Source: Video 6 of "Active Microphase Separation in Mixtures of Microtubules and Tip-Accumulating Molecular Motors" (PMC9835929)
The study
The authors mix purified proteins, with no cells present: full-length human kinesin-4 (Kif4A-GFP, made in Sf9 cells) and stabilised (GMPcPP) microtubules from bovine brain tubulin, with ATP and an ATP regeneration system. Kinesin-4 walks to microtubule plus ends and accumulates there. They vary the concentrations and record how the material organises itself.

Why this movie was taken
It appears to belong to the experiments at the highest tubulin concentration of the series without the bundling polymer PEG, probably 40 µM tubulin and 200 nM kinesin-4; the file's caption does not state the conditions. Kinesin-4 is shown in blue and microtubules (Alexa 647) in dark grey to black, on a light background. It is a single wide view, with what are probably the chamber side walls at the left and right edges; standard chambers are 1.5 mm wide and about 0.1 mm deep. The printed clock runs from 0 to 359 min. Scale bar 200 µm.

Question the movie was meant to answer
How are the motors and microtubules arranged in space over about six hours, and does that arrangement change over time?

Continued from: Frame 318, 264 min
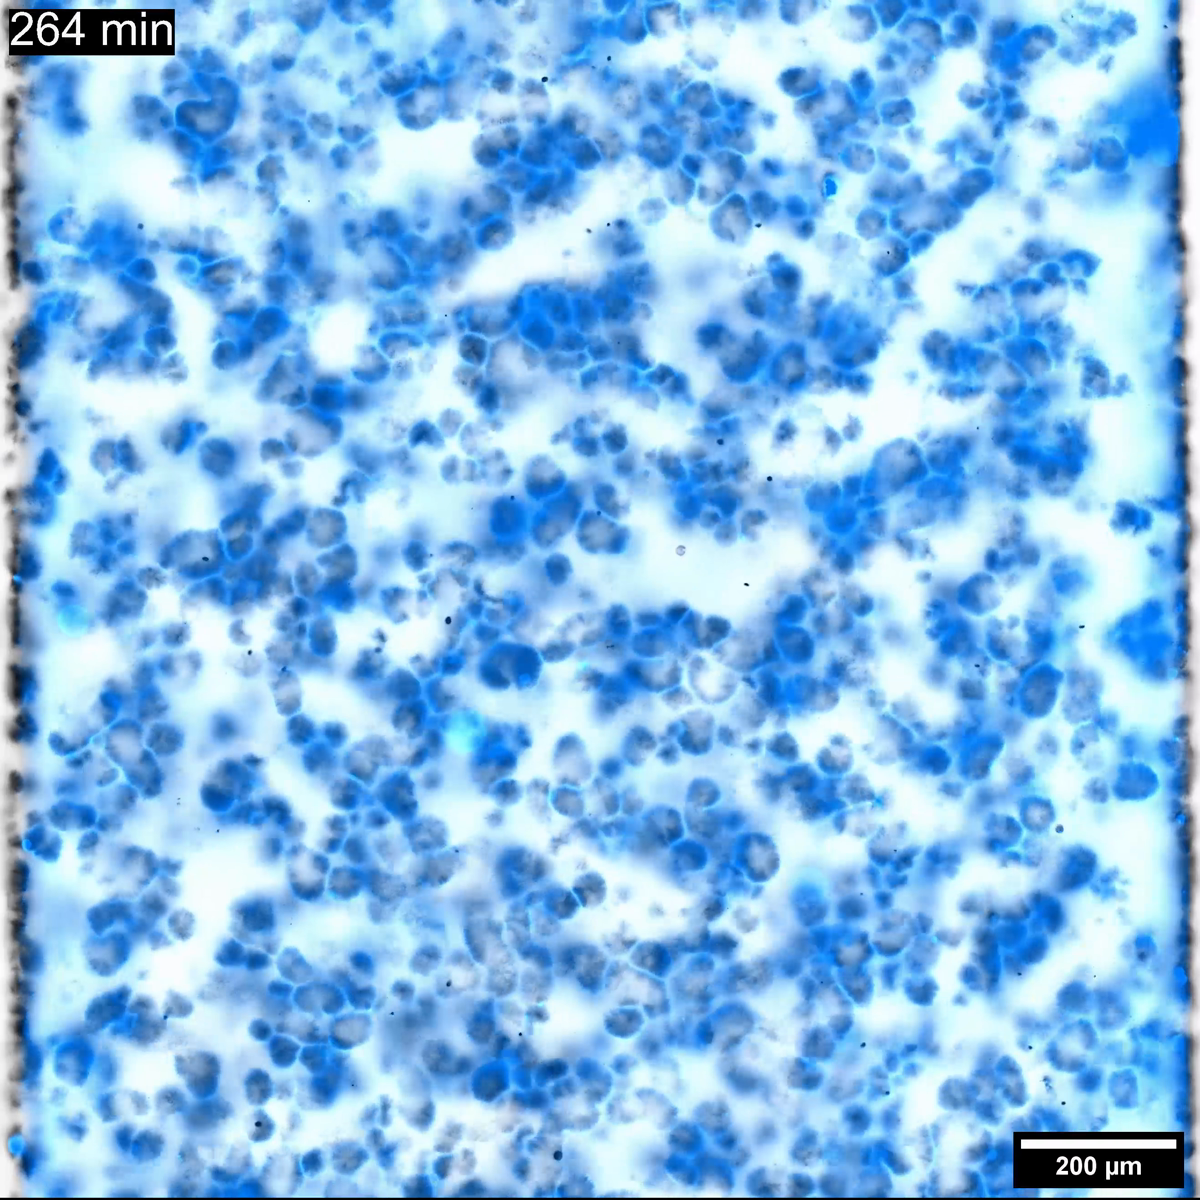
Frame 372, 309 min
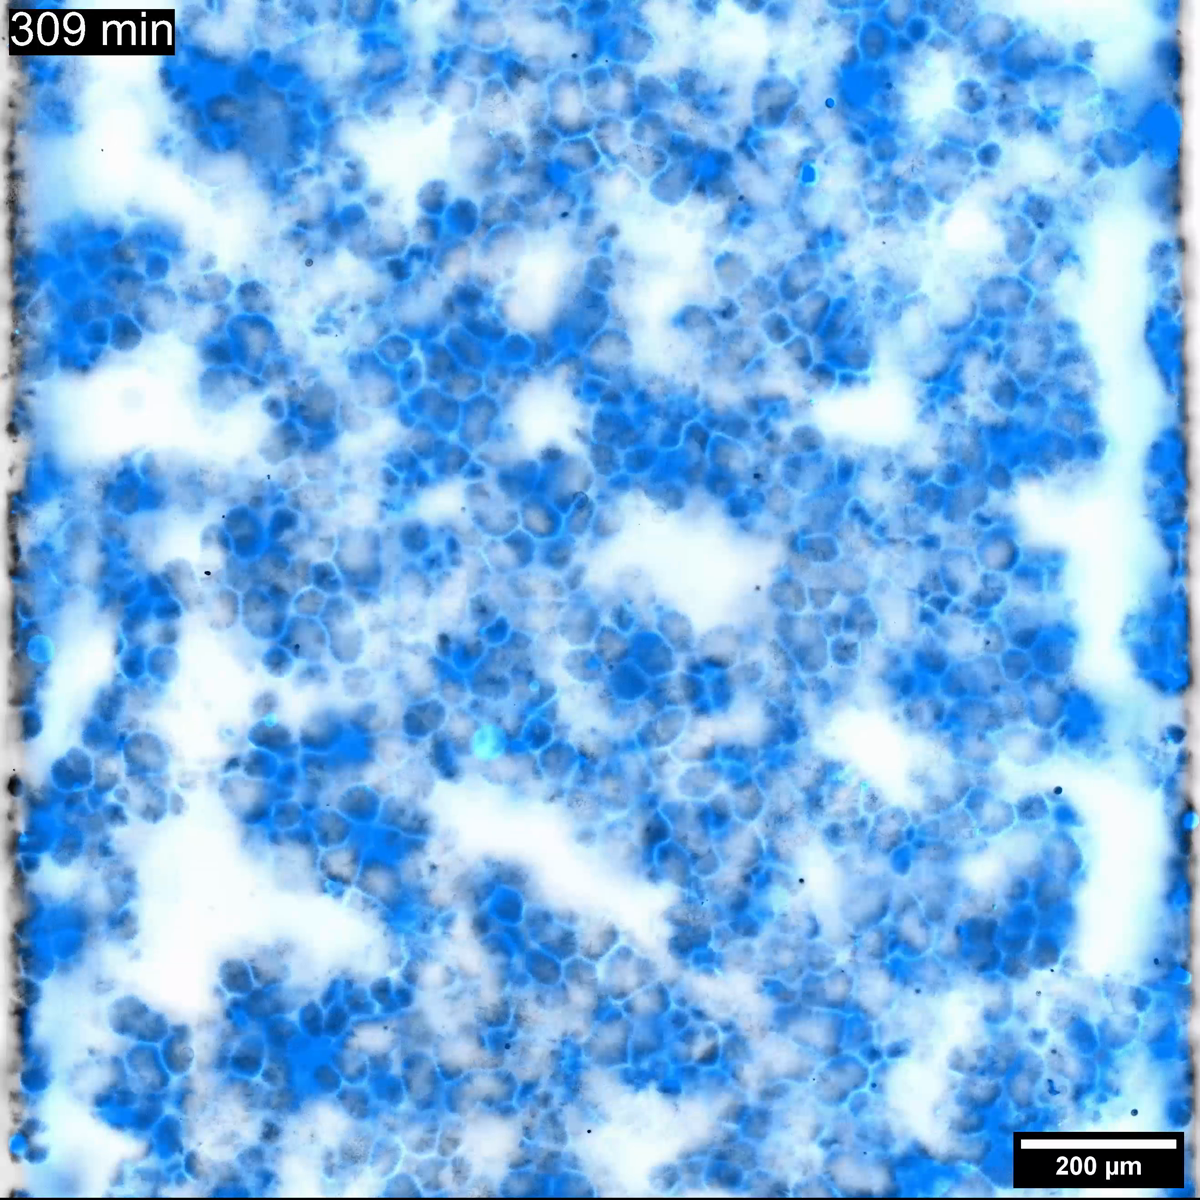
The motor-microtubule compartments now pull together into a nearly continuous foam, with the empty space gathered into fewer, cleaner voids. From 264 to about 286 min, scattered clusters join, pale protein haze clears from the gaps, and voids merge, one at lower left reaching roughly 300 µm across. Contraction also draws the network off the right wall, opening a gap up to roughly 80 µm wide while motor-rich patches stay on the wall and a few bridges still span it.

After about 294 min the large voids barely change, while motor-rich walls continue to link into polygons with three-way junctions. The two proteins are now clearly sorted: walls are microtubule-poor and richer in kinesin-4 than the interiors they enclose. Compartments keep a similar size, mostly about 30-50 µm, and some groups keep their neighbours, so this is packing and joining more than compartment growth. Kinesin-4 probably zips plus ends from adjoining surfaces into shared sheets, which would pull neighbours together. The motors are still working, because local structures still shift about 4 µm every five minutes, compared with 6 µm at 264 min. The steadier void outlines therefore more likely reflect wall attachments and a connected network resisting further contraction, with at most a modest loss of activity.

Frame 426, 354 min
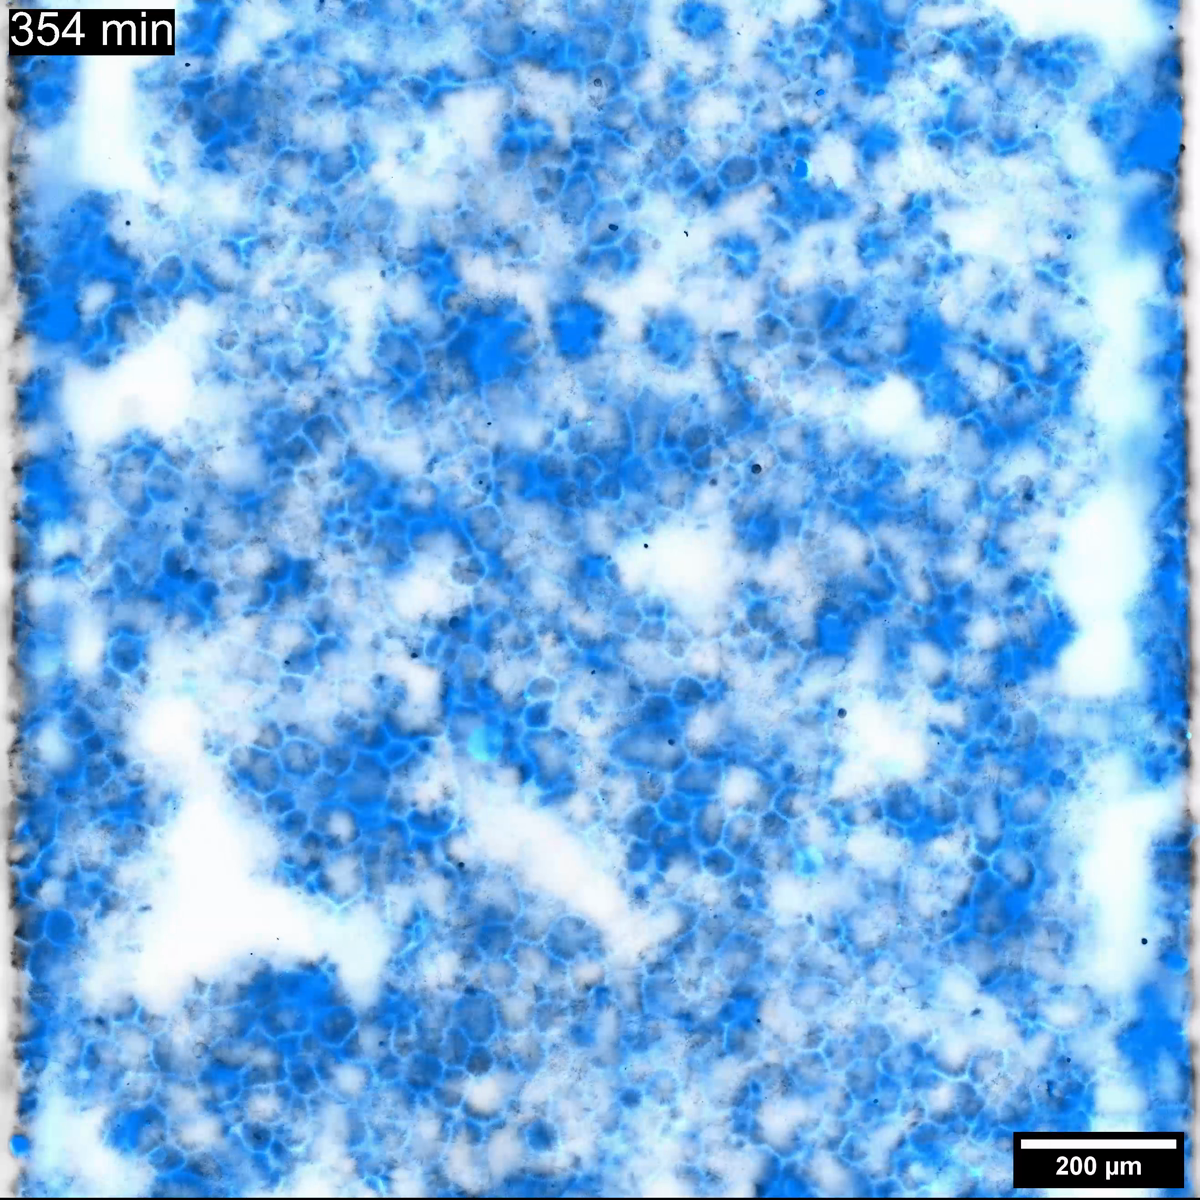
The foam keeps remodelling: more compartments join it and material spreads back into some of the open space. Gaps in the upper and central foam gradually fill with small compartments and granular haze, the mid-chamber void shrinks, and parts of the right-wall gap are bridged or clouded. The large lower-left void largely keeps its shape while its upper arm narrows, so filling is uneven. Recognisable compartments become about a fifth more numerous but only slightly smaller, so added compartments account for more of the change than shrinkage. They share thin motor-rich walls with three-way junctions.

Motors are probably still sliding filaments, dividing or rebuilding sheets and extending the network outward, as in the earlier cluster breakup, though splitting of individual compartments cannot be followed and some haze may be out-of-focus material. Local structures shift about 4-5 µm every five minutes until about 345 min, so the foam seen at 309 min was not a final, arrested state. From about 349 min this movement falls to about 3 µm, the first sign of slowing across the network. Filament polarity across the walls remains unresolved.

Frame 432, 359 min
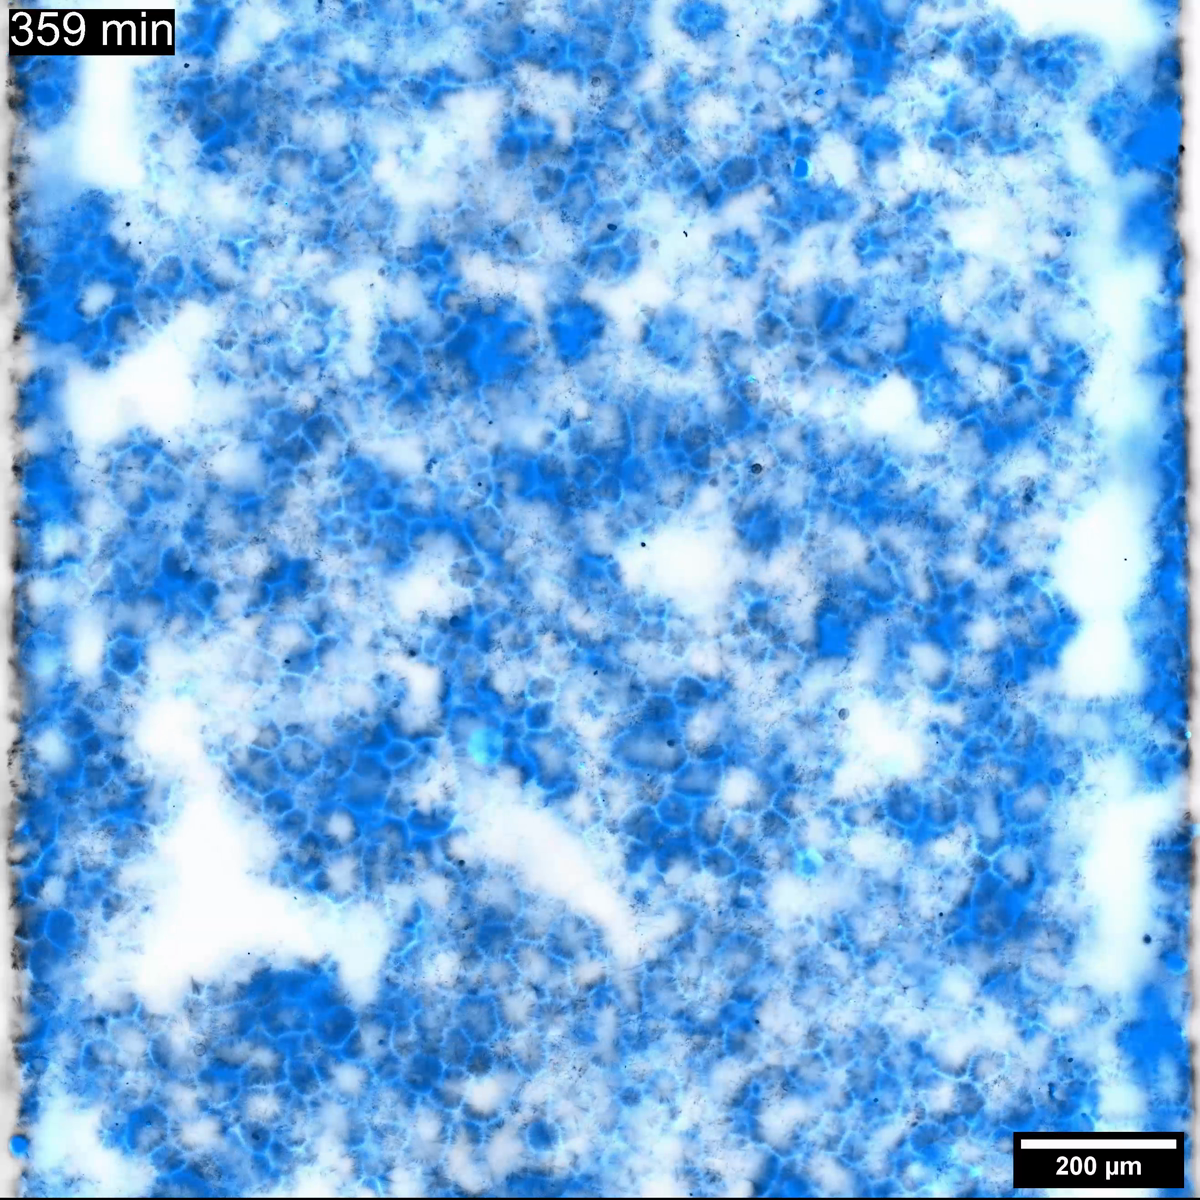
The foam almost stops moving in these last five minutes. Polygonal compartments beside the mid-chamber void keep the same neighbours and three-way junctions, the large voids keep their outlines, and local structures shift only about 1 µm, compared with 4-5 µm per five minutes until about 345 min. This is a rapid slowing across the chamber, not just too short an interval to see change. At the same time, small dark microtubule-rich specks and fringes appear or sharpen over the compartments and along void edges, while the side-wall texture sharpens only slightly, so a focus shift of the whole view is unlikely to explain all of it. The ATP supply may be running out, leaving motors bound and locking the network as filaments settle into small bundles; a mechanically jammed foam could also stop, and the movie reports neither ATP nor motor stepping.

Over six hours, the motors and microtubules passed from a mixed, aligned mesh through bending, streaks, contracting clumps and cluster breakup to a connected foam. The arrangement therefore changed repeatedly, and the record ends just after it slows, too soon to show whether the foam is a lasting final state. The walls fit plus-end sheets with microtubules on either side, but filament polarity was never resolved.

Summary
Kinesin-4 uses ATP to walk to microtubule plus ends, where it accumulates and can probably crosslink and slide neighbouring filaments. Because GMPcPP microtubules are stable, this transport probably drives most of the rearrangement.

From 0 to about 60 min, motors and microtubules stayed mixed in a faintly aligned mesh that slowly bent, moving sideways in alternating directions along the channel; a gap widened around one compact motor-rich body. Streaks emerged at about 60-83 min, then pinched into clumps at 90-94 min, first toward the right and across the chamber by 107 min. Clumps merged into clusters until about 151 min, with microtubules in an outer rim and motors deeper inside, while protein-poor voids opened. The clusters then became granular, broke apart and spread by 219 min. From about 234 min the order was reversed: motor-rich outlines joined into shared walls around microtubule-rich compartments. This foam contracted until about 294 min, then gained compartments and refilled some gaps. From about 349 min its movement fell sharply, and it had nearly stopped by 359 min.

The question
The movie answers this clearly at the scale of the chamber and partly at the scale of filaments. The arrangement changes repeatedly: a mixed, aligned mesh that begins to bend (0 and 37 min), streaks (83 min), separate clumps (96 min), clusters and voids (129 min), dispersed fragments (219 min), rounded compartments with motor-rich outlines (264 min), and a connected foam with three-way junctions (359 min). The two proteins first condense together, then sort: microtubules outside and motors inside the clusters, and later motor-rich walls around microtubule-rich interiors. The walls fit plus-end sheets with filaments on either side, but filament polarity is unresolved. The near-stop at the end cannot show that the foam is a lasting final state, and one chamber cannot show that the sequence is reproducible.

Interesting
1. The mesh bent slowly for over an hour, in waves a few hundred micrometres long, before streaks and clumps formed nearly everywhere within about 20-30 min. Motors may first extend or compress the aligned filaments and contract them only once enough plus ends carry motors. The order is clear; its cause is a guess. Varying motor dose and microtubule length while tracking single labelled filaments would test it.

2. Between about 174 and 264 min, clusters with a microtubule rim and motors inside gave way to compartments with motors outside and microtubules inside. Motor-lined surfaces may fold inward and enclose their filaments, as in another movie of this study, or clusters may fall apart and reassemble. The reversal is fairly certain; the route is not. Confocal stacks with polarity-marked microtubules, following single clusters, would test it.

3. Movement fell about fourfold between about 345 and 359 min as microtubule-rich specks appeared. The fall is clear. ATP may have run out, or the connected foam may have jammed. Adding fresh ATP should restart an exhausted foam but not a jammed one.

